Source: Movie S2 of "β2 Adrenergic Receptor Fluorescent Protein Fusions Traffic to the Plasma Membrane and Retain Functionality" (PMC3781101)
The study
The authors fuse seven fluorescent proteins, one at a time, to the carboxyl terminus of the mouse β2 adrenergic receptor (β2AR), a G-protein coupled receptor, and test whether the tags alter where the receptor goes in the cell and how it responds to ligand. Cells are OP 6, a mouse olfactory placode line with long extensions and many filopodia.

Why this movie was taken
It is one of a set, one per fusion, filmed live with the agonist isoprenaline (10 µM). A single OP 6 cell transiently expresses β2AR::mCerulean3 from a CMV promoter. Cyan is the tagged receptor, the only marker; nothing else is labelled. Single-plane spinning disk confocal images, 60x oil objective, one panel. One image every 5 min for 20 min (5 frames). No clock or scale bar is printed; whether the first frame is just before or just after isoprenaline was added is not stated.

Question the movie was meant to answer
Does the distribution of the tagged receptor in the cell change during isoprenaline exposure, and if so, how, where and when?

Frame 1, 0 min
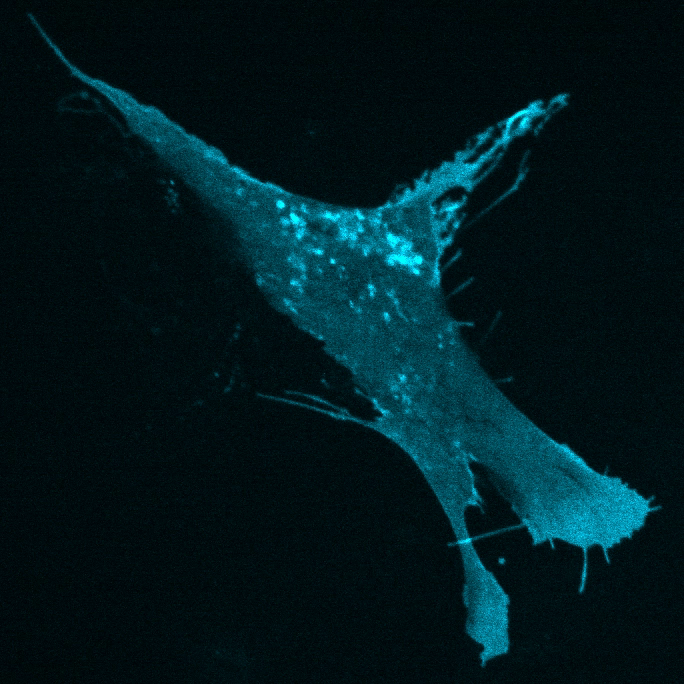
This cell carries β2AR, a seven-helix receptor that normally sits in the plasma membrane and, when isoprenaline binds, activates Gs and raises cAMP. From other work, kinases then phosphorylate its cytoplasmic tail, arrestin binds, and clathrin-coated pits carry the receptor into endosomes within minutes, for recycling or degradation. mCerulean3 is fused to that same tail, which also ends in a PDZ-binding motif used in recycling, so the experiment asks whether tagged receptor still redistributes with agonist.

At this point much of the receptor appears to be at the surface. It fills the thin filopodia, which contain little besides membrane and actin, and traces stretches of the cell edge. The even signal across the broad lobe at the end of one extension is probably flat membrane lying within the optical section, and this lobe is almost free of puncta.

A second pool is already internal: bright, often clustered puncta crowd the cell body near the base of the branched process, with smaller groups further along. They could be biosynthetic cargo from strong CMV expression, constitutively formed endosomes or lysosomes, or early uptake if agonist is already present. The informative change would therefore be new puncta in the smooth extensions as surface signal falls.

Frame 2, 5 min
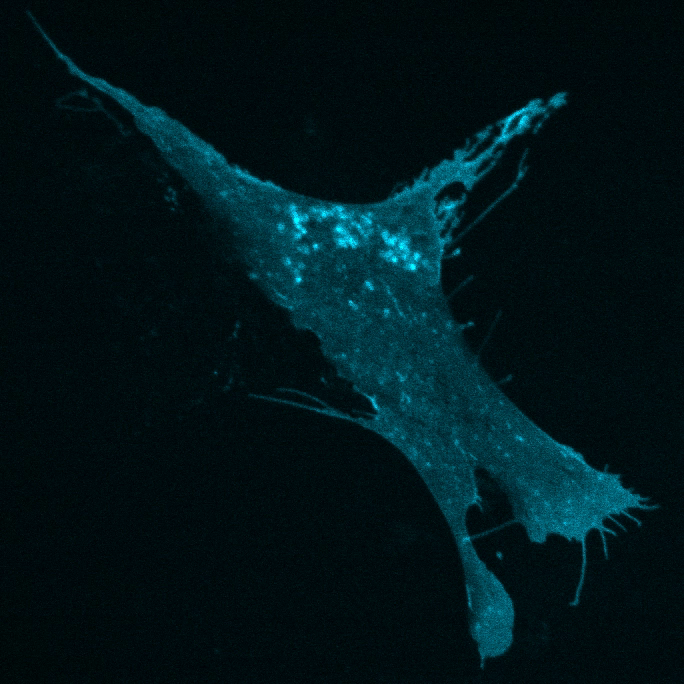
The receptor has begun to gather into small, scattered puncta in the extensions that were smooth five minutes ago, as expected if agonist-bound β2AR is being internalised. Faint spots now dot the broad process, the cell body next to it and the terminal lobe. Because they appear across the process, far from the older bright clusters, the puncta probably formed locally from nearby membrane. They could be early endosomes or receptor gathered in clathrin-coated pits still at the surface; without an endosome marker the two cannot be told apart.

The lobe's even signal has fallen by about a third, but this does not by itself show loss of surface receptor: the cell body dims by about a quarter, and a receptor-positive thread lying outside the cell by about 40%, so bleaching or a focus shift probably contributes much of it. Filopodia and cell edges still carry receptor, so any uptake is partial. The clusters in the cell body persist, which fits a pool that predates this response.

The lobe's margin has also pulled back between its filopodia, giving up about a quarter of the outer lobe and leaving some as probable retraction fibres; whether cAMP signalling drives this cannot be told here.

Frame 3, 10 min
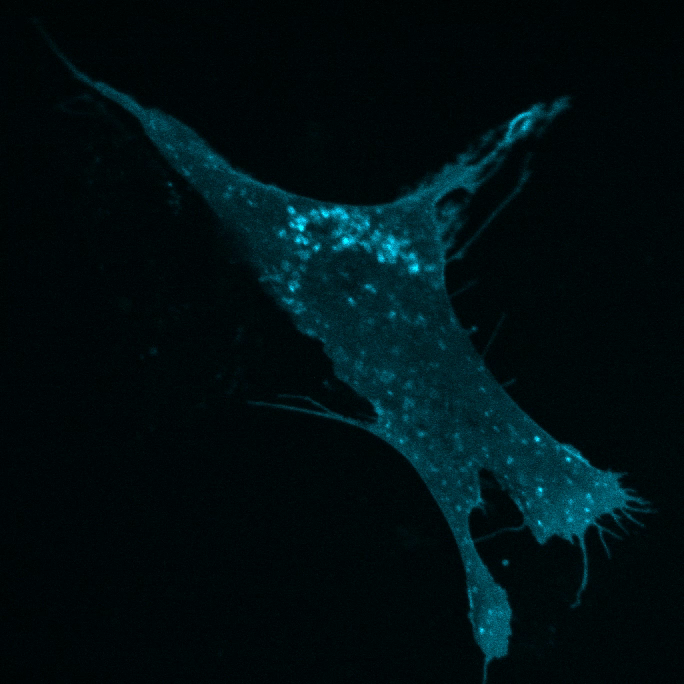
Β2AR is now concentrating into brighter, more distinct puncta in the extensions, which strengthens the case for continuing agonist-driven endocytosis. The faint spots in the terminal lobe have become clear bodies, roughly twice as many now standing well above their surroundings, and similar ones stand out in the foot of the narrow process beside it and in the tapering extension at the opposite end of the cell. They brighten without becoming measurably wider, as expected if vesicles keep delivering receptor to endosomes too small to resolve, or if more receptor gathers at each surface cluster; five-minute sampling shows no fusion directly.

The lobe keeps retracting, more slowly than before, and its webs of membrane draw back further between the thin processes.

In the cell body, puncta now form a more continuous arc around a dim oval, probably the nucleus, and more appear along the nearby cell margin. Inward transport of endosomes along microtubules could add to this arc, but the older pool lies there too. The branched process has blurred, so a focus shift may explain part of the arc and the dimmer cell body. The terminal lobe's filopodia remain sharp, making its puncta the safer evidence. Receptor persists on filopodia and edges, so internalisation is still incomplete.

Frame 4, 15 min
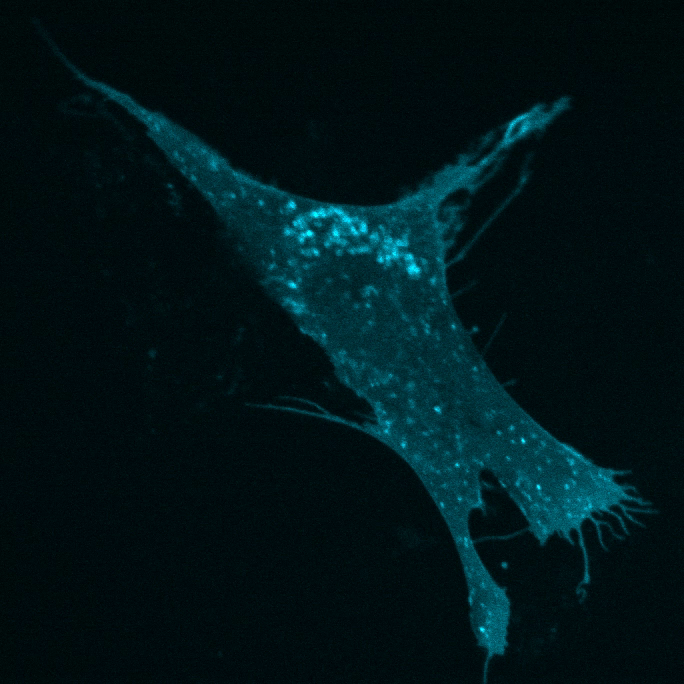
Β2AR continues to occupy a scattered punctate pool, with only small gains since 10 min. Puncta are slightly more numerous in the terminal lobe, especially near its inner margin, while their number in the broad process and the tapering extension shows no clear rise, so the fast phase of redistribution seems to be over. In the broad process most puncta cannot be matched to those of five minutes ago, yet more than chance predicts, perhaps a third, are still close to where they were. That mixture suits endosomes of which some move and others stay put, but short-lived coated pits replacing one another would also change places. A few line up in short rows, perhaps along microtubules, though five-minute sampling cannot follow transport.

The lobe itself has gone on shrinking, by about another tenth of its outer area, and more thin fibres now splay from the receding margin. Puncta therefore lie closer together partly because the lobe is smaller.

The large clusters beside the nucleus have rearranged without clearly expanding. Filopodia and edges retain receptor, and the lobe's even signal shows no clear further fall. Recycling may now be offsetting part of the uptake, but this movie cannot separate the two.

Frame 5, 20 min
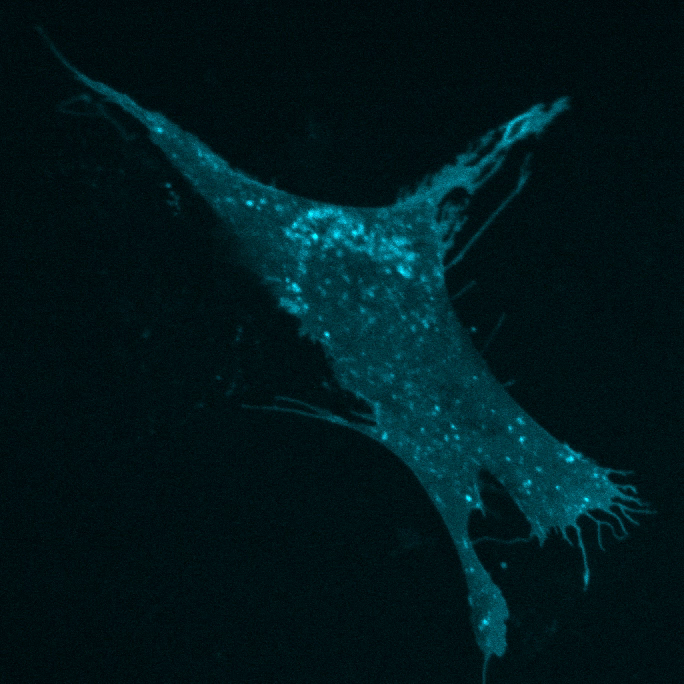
Β2AR puncta in the terminal lobe have rearranged rather than multiplied: they are packed about as densely as at 15 min and are no wider, but a few are now very bright, and several sit in pairs or clumps near the margin. Endosomes that cluster or exchange receptor could give this; fusion is possible, but the unchanged width does not show it.

The even signal in the lobe and in the foot of the neighbouring narrow process has dropped by about a fifth to a quarter, while the broad process has hardly dimmed. Bleaching should affect both, so renewed loss of surface receptor at these ends is possible, though a focus change could also do it. The lobe's margin has withdrawn again, so its outer part has lost nearly half its area since the start.

Around the probable nucleus, many small puncta now cover the formerly dim oval, the large clusters stand out less, the branched process looks crisper, and faint traces lying outside the cell have brightened. The focal plane has probably shifted toward the cell's underside, so these may be endosomes or membrane spots beneath the nucleus rather than new uptake.

Filopodia and edges still carry receptor after 20 minutes. Overall, the tagged receptor redistributed visibly within five minutes into scattered puncta, which brightened by 10 min and then mainly rearranged. An untreated cell with GFP-tagged receptor, from the same study, keeps smooth extensions for as long, so partial agonist-driven internalisation is the likeliest reading, although the tag differs and no endosome marker was used.

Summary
Β2AR is a surface receptor that raises cAMP through Gs when isoprenaline binds. In other cells, phosphorylation and arrestin binding then send it through clathrin-coated vesicles into transferrin-positive endosomes, from which most of it recycles (PMC2569931). At 0 min, tagged receptor filled the filopodia, cell edges and smooth terminal lobe, while bright clusters already lay in the cell body, probably biosynthetic, endosomal or lysosomal. By 5 min, faint puncta had appeared across the broad process and lobe. The even signal dropped too, but so did that of the cell body and of traces outside the cell, so that drop is weak evidence of uptake. By 10 min the puncta were brighter and more distinct, without being wider, and others stood out in the foot of the narrow process. At 15 min their number had nearly levelled off; most had new positions, but some stayed. At 20 min those in the lobe were as dense as before, with a few very bright or clumped, and the even signal at the lobe and foot dropped again. The lobe retracted throughout, fastest in the first five minutes. Filopodia and edges kept receptor to the end, so any uptake was partial. Focus shifts make changes around the nucleus less certain than those in the lobe.

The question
Yes, the distribution changes; the movie answers where and when fairly clearly, but how only partly. Receptor shifts from an even signal to scattered puncta, most convincingly in the terminal lobe and broad process: almost smooth at 0 min, faintly spotted at 5, distinctly punctate at 10, then rearranged at 15 and 20. The foot of the narrow process follows; the tapering extension at the other end changes less clearly. The older clusters beside the nucleus persist and rearrange without clear growth. An untreated cell with GFP-tagged receptor, from the same study, has similar central clusters but keeps smooth extensions and gains no puncta over its series, while an isoprenaline-treated GFP cell does gain them. Agonist-driven endocytosis is therefore the likeliest cause. Surface clustering is not excluded, the untreated cell carries another tag, and bleaching or focus may account for much of the dimming. Without an endosome marker or a known addition time, neither the compartment nor the exact delay is established.

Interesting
First, filopodia retain receptor at 20 min while puncta fill the adjacent lobe. Their narrow, actin-filled shafts may exclude clathrin pits, or receptor may be replenished by diffusion. Retention is clear; the reason is a guess. Photobleaching recovery on single filopodia, with labelled clathrin, would test it.

Second, the lobe's margin pulls back in every interval. Its outer part loses about a quarter of its area in the first five minutes and roughly a tenth in each later step, nearly half in all, leaving a growing fan of thin processes, probably retraction fibres. In prostate cancer cells, cAMP acting through PKA inhibits RhoA and reshapes the cell within an hour (PMC3510439), but spontaneous motility or a medium change could do the same here; the untreated GFP cell also withdraws a ruffled edge. The retraction is clear, its cause unknown. Vehicle, a β-blocker and forskolin would separate these.

Third, faint receptor-positive spots and threads lie outside the cell, some in nearly the same places throughout. They may be membrane left by migration, vesicles, or part of a weakly expressing neighbour. I am unsure which. A general membrane dye with longer filming, before agonist as well, would show their origin.

